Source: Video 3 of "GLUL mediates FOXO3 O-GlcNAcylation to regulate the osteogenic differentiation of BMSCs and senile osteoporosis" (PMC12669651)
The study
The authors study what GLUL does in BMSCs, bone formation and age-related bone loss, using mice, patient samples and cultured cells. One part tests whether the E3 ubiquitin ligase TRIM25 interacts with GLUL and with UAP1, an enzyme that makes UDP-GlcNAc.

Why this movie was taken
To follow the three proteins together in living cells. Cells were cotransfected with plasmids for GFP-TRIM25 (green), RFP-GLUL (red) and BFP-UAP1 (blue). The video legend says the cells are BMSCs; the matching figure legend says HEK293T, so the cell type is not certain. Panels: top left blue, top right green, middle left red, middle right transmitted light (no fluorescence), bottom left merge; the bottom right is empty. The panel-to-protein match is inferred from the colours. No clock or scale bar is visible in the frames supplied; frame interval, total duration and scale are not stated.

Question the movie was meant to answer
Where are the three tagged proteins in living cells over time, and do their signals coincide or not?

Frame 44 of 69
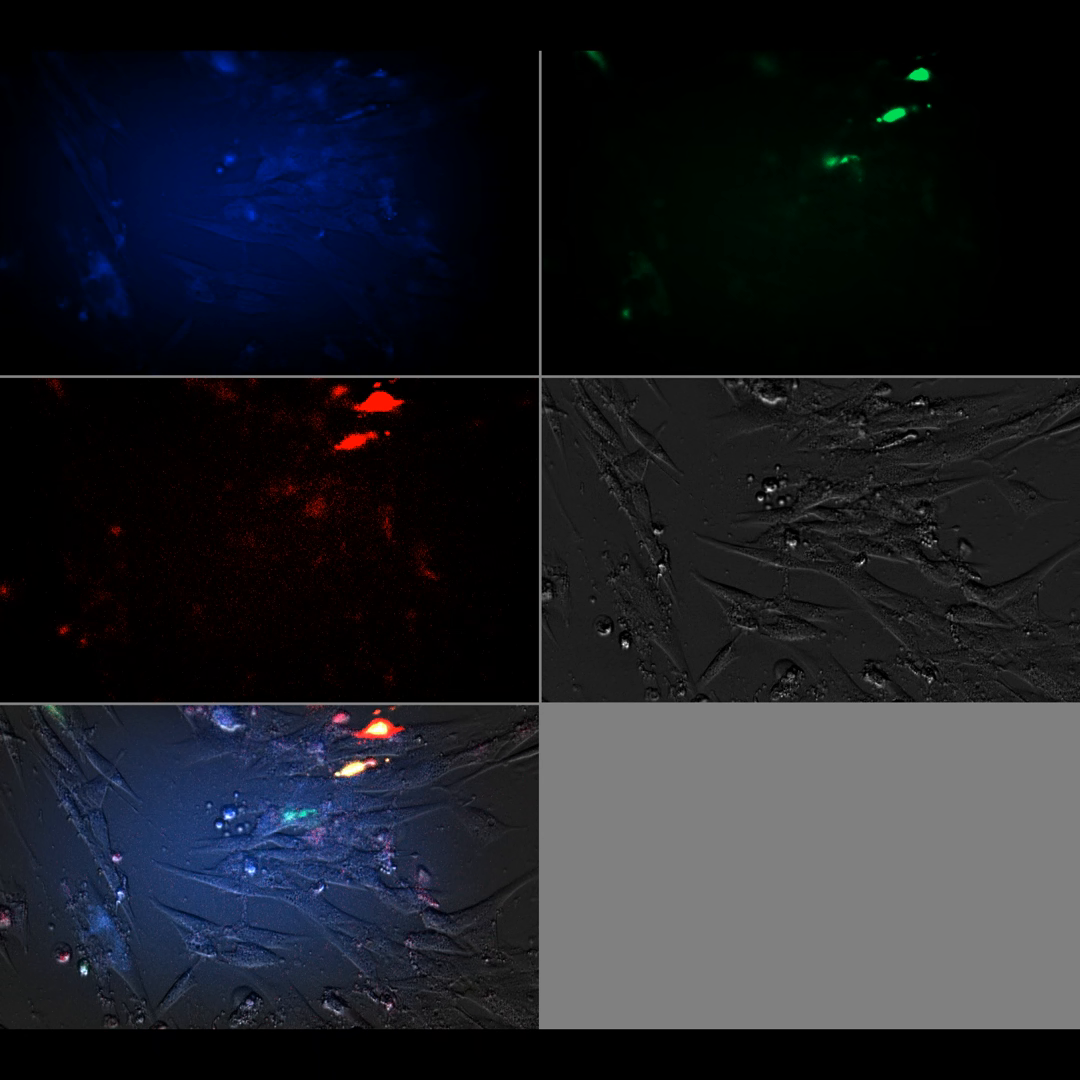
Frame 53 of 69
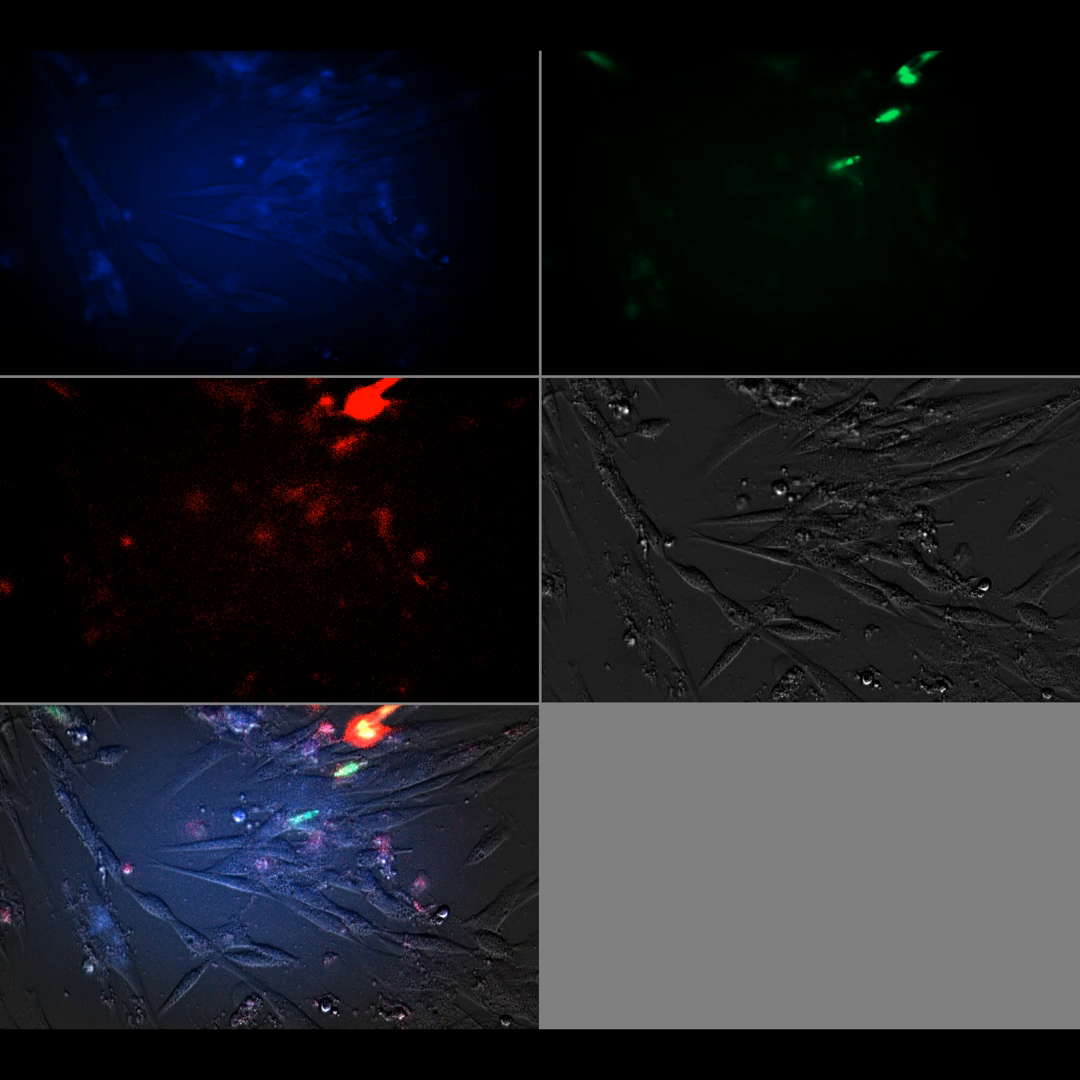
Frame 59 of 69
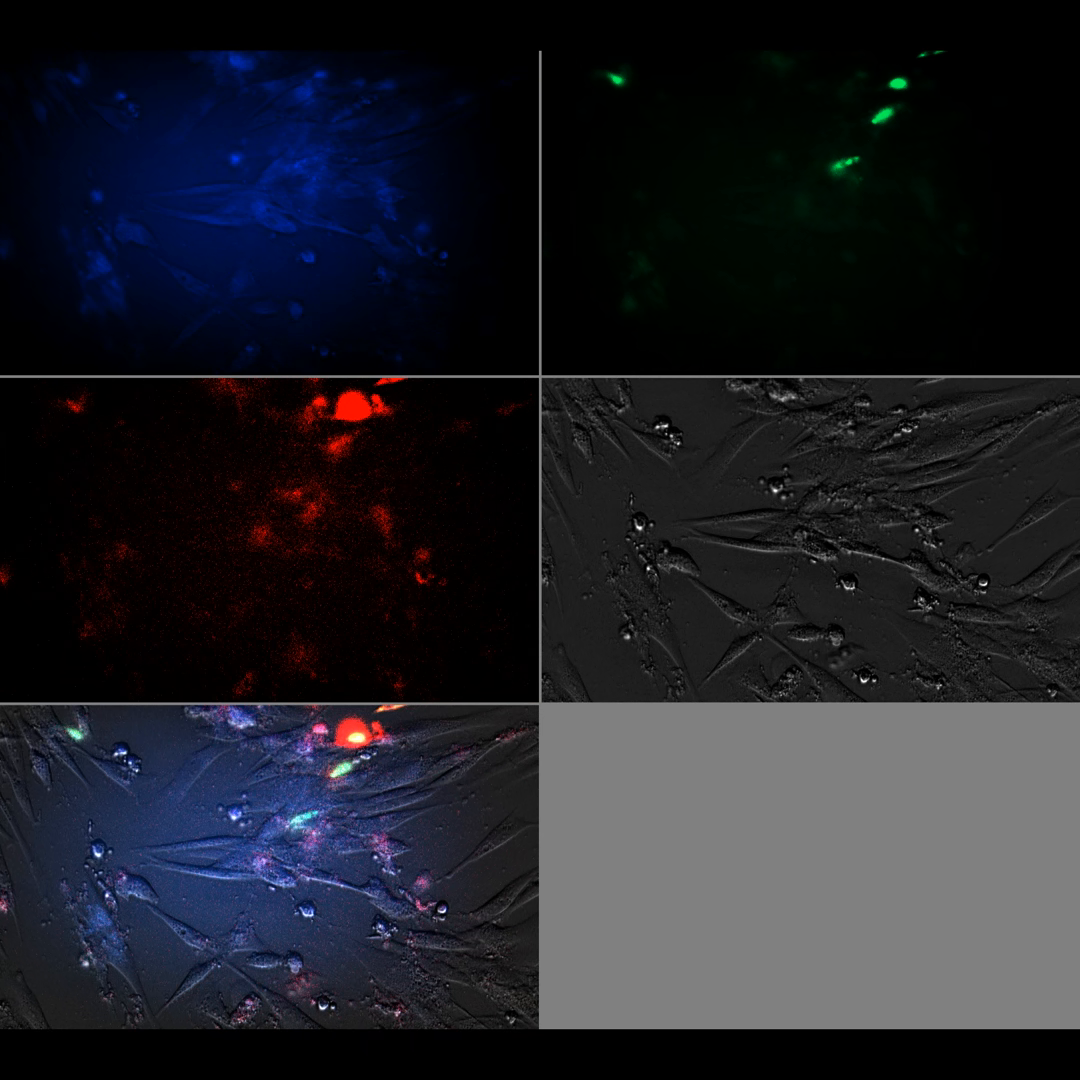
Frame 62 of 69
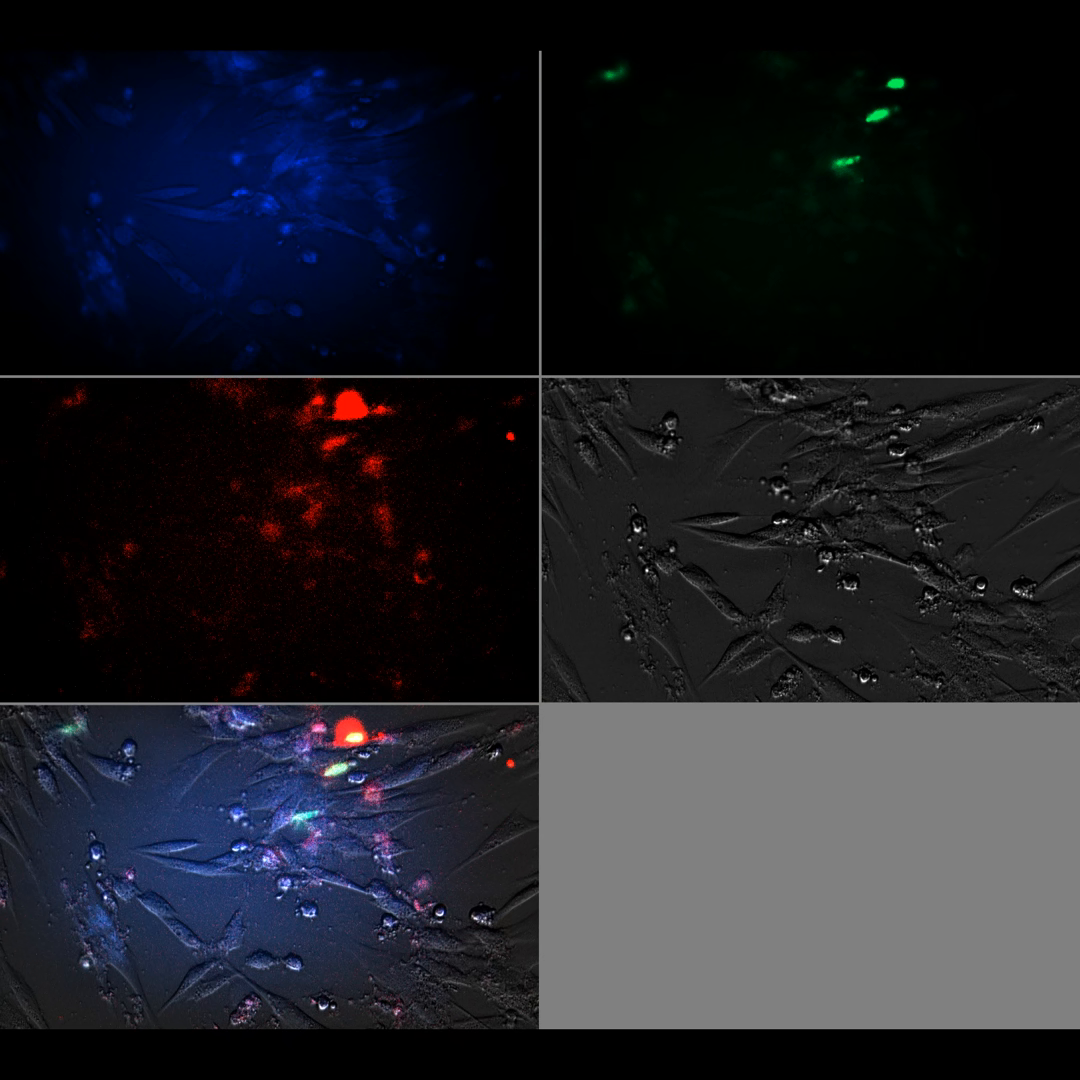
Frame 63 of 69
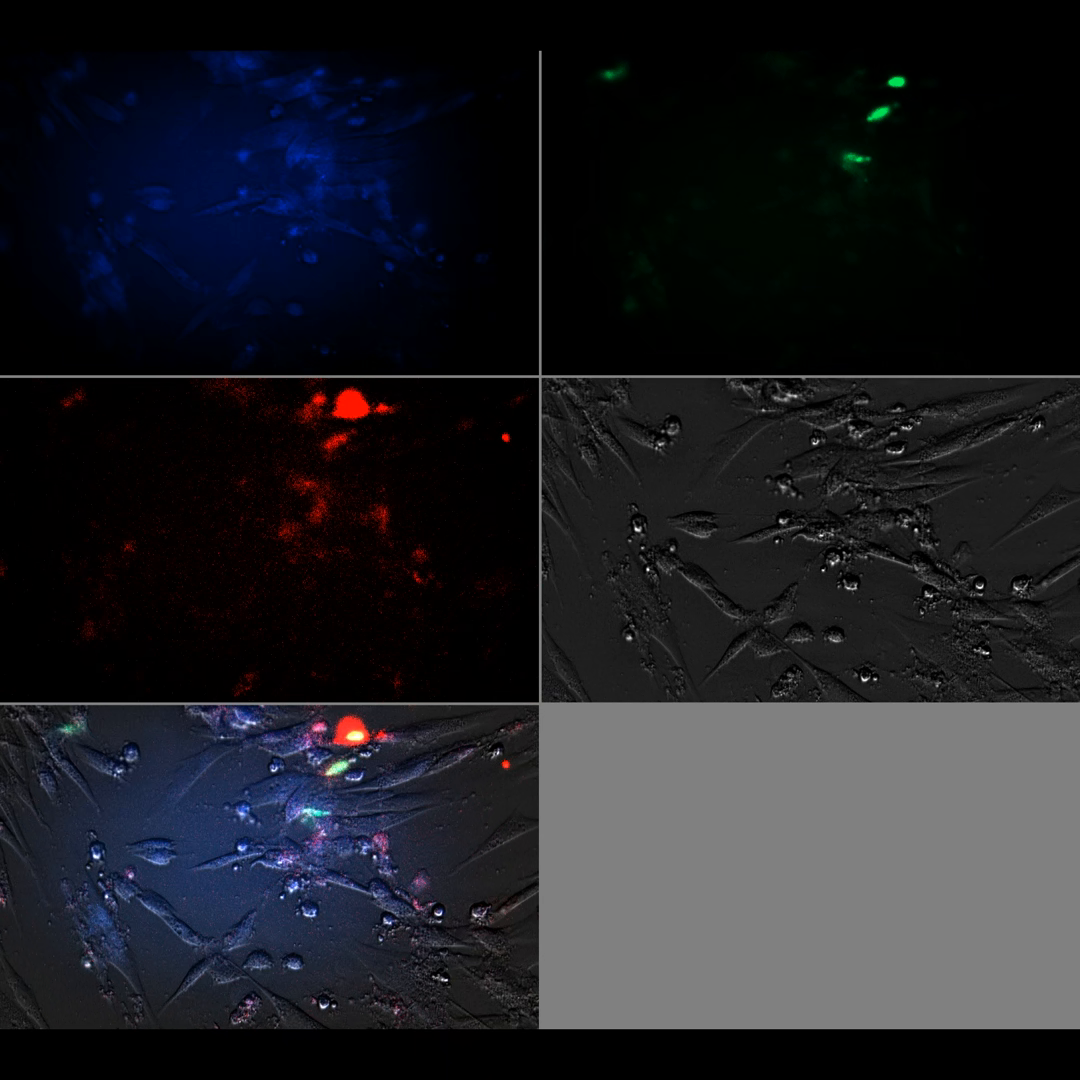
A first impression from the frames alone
Stepwise loss of GLUL while TRIM25 persists in the same cell. Seen: the cell is nearly saturated with GLUL through frame 47, is clearly weaker by 49 to 51, and turns from both-protein to TRIM25-dominated in the merge. TRIM25 barely changes and the neighbouring edge cell stays saturated. Known: an E3 ligase can drive proteasomal loss of a substrate. Inference: a sudden TRIM25-linked turnover is possible, but the abruptness and the flattening of the refractile beads also fit selective leakage, a pH or oxidation effect on the RFP, or GLUL leaving the focal plane. Because the signal was partly saturated, the true fall could be larger than it looks.

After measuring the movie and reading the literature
One collapsed cell suddenly dims in three colours
In one transfected cell that had shrunk and rounded about 18 frames earlier, all three tag colours dimmed together, which fits a leaking membrane better than selective destruction of GLUL by TRIM25, though no test of leakage was made.

What decides between leakage, quenching and degradation cannot be run here: the movie has no membrane dye, caspase marker, free RFP, proteasome inhibitor or unclipped data. What follows is one cell's event and its most likely reading.

The first reader saw a real event but described half of it. The second central cell abruptly loses red GLUL signal in frames 49 and 50; frame 48 is its brightest. Clipped red pixels go from 236 to 11 to 0, and the core loses at least half its displayed intensity.

The claim that TRIM25 barely changes fails. Its display is clipped, which hides loss. Green falls in the same frames: 20% at the rim, 19% in the box, about 33% in a clipping-aware fit. Blue, presumed UAP1, loses over half its contrast by frame 51; none of 400 displaced positions fell as far. The refractile ridge dulls and a green halo appears close outside the body. Field sharpness is constant and the edge cell brightens, so a focus jump, lamp change or bleaching is unlikely.

The cell's history fits. Between frames 30 and 31 it shrank from a spread, dim spindle to a small bright body. Red then rose for 17 frames beside concentrated TRIM25, not what TRIM25-driven turnover predicts. About 18 frames after collapse, everything fell together.

The count limits the claim: the three-colour step is in 1 of 3 cells. Cell 1, collapsed at frame 26, lost much of its green at frames 37-40, more gradually, with no step in refractility or blue and only an ambiguous red dip. The edge cell is confounded by a neighbour. Also against simple rupture: the loss is incomplete, red falls more than green, one refractile bead remains, and green partly recovers later.

I judge late membrane failure with partial release of soluble protein about 75% likely; tag quenching or a local change of shape are the serious rivals, TRIM25-driven loss of GLUL about 3%. Apoptosis and rupture are inferred.

The paper does not report the event. One sentence cites Video 3, and Fig. 4E is a still of a different field. Its degradation claim concerns UAP1, with GLUL as competing binder. Sudden release of a soluble fluorescent protein after apoptosis is published, with better retention of an insoluble tag (PMC5253725). Only the unequal loss is left as new, from one cell. The caution is narrow: this cell's saturated red-green overlap followed its collapse and ended with a fall of all colours, so neither is evidence about interaction or turnover.

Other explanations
1. TRIM25-driven proteasomal loss of GLUL: about 3%. For: red falls most. Against: green and blue fall in the same frames with refractility; box red had risen from 90k (f33) to 137k (f48) beside concentrated TRIM25; the source paper has UAP1, not GLUL, degraded by TRIM25. Untested: inhibitor, dead ligase.
2. pH or oxidation quenching of tags, alone: about 12%. For: unequal loss by colour. Against: refractility falls and a green halo appears. Untested: free RFP.
3. Local flattening, swelling or focal shift of this cell, alone: about 8%. For: nearby halo, duller ridge, partial green recovery later. Against: field sharpness constant; fall exceeds what the halo visibly gains.
4. Display, lamp or bleaching artefact: about 2%. Against: edge cell brightens and neighbours do not dim. Clipping does explain why green looked unchanged to the first reader.

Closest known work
Nearest: PMC5253725 (opened). Live imaging of cells with a soluble FRET probe and mito-DsRed; 'a few cells showed sudden release of the transgene after its cleavage (secondary necrosis)', most cells moving from apoptotic to necrotic 45 min to 3 h after caspase activation; the insoluble tag stays. Same: delayed sudden loss of soluble fluorescence in a dying cell. Different: caspase readout and drug treatment; no TRIM25, GLUL or UAP1. Left as new: only the unequal loss of the tags, from one cell and unproven.
PMC8720079 (opened): dextran passage in apoptosis-driven secondary necrosis; pore formation is gradual.
PMC11096359 (opened): GFP-TRIM25 condensates; no leakage.
PMC12224959 (opened): glutamine synthetase turnover through HDAC6/USP9X by blots and cycloheximide chase; no TRIM25 in passages read.
PMC12669651 is the source; it was the only TRIM25-GLUL paper a check returned.

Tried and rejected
Censored 2D Gaussian fits: indicative only, poor rms for red and unreliable from about f53. Fixed core mask: unreliable after f55 because the cell moves. Red halo: drifts upward before and after, so not relied on. Edge cell as a third example: green body 46.4k -> 32.4k (f56-58) and red clipped area shrinks, but a touching bright cell withdraws then; not counted. BiFC step search: 91 and 56 hits, mostly with total box signal kept (moving cells), so no count claimed. Search for cereblon-driven glutamine synthetase degradation: nothing on that enzyme returned. Frame interval unknown, so no minutes given.

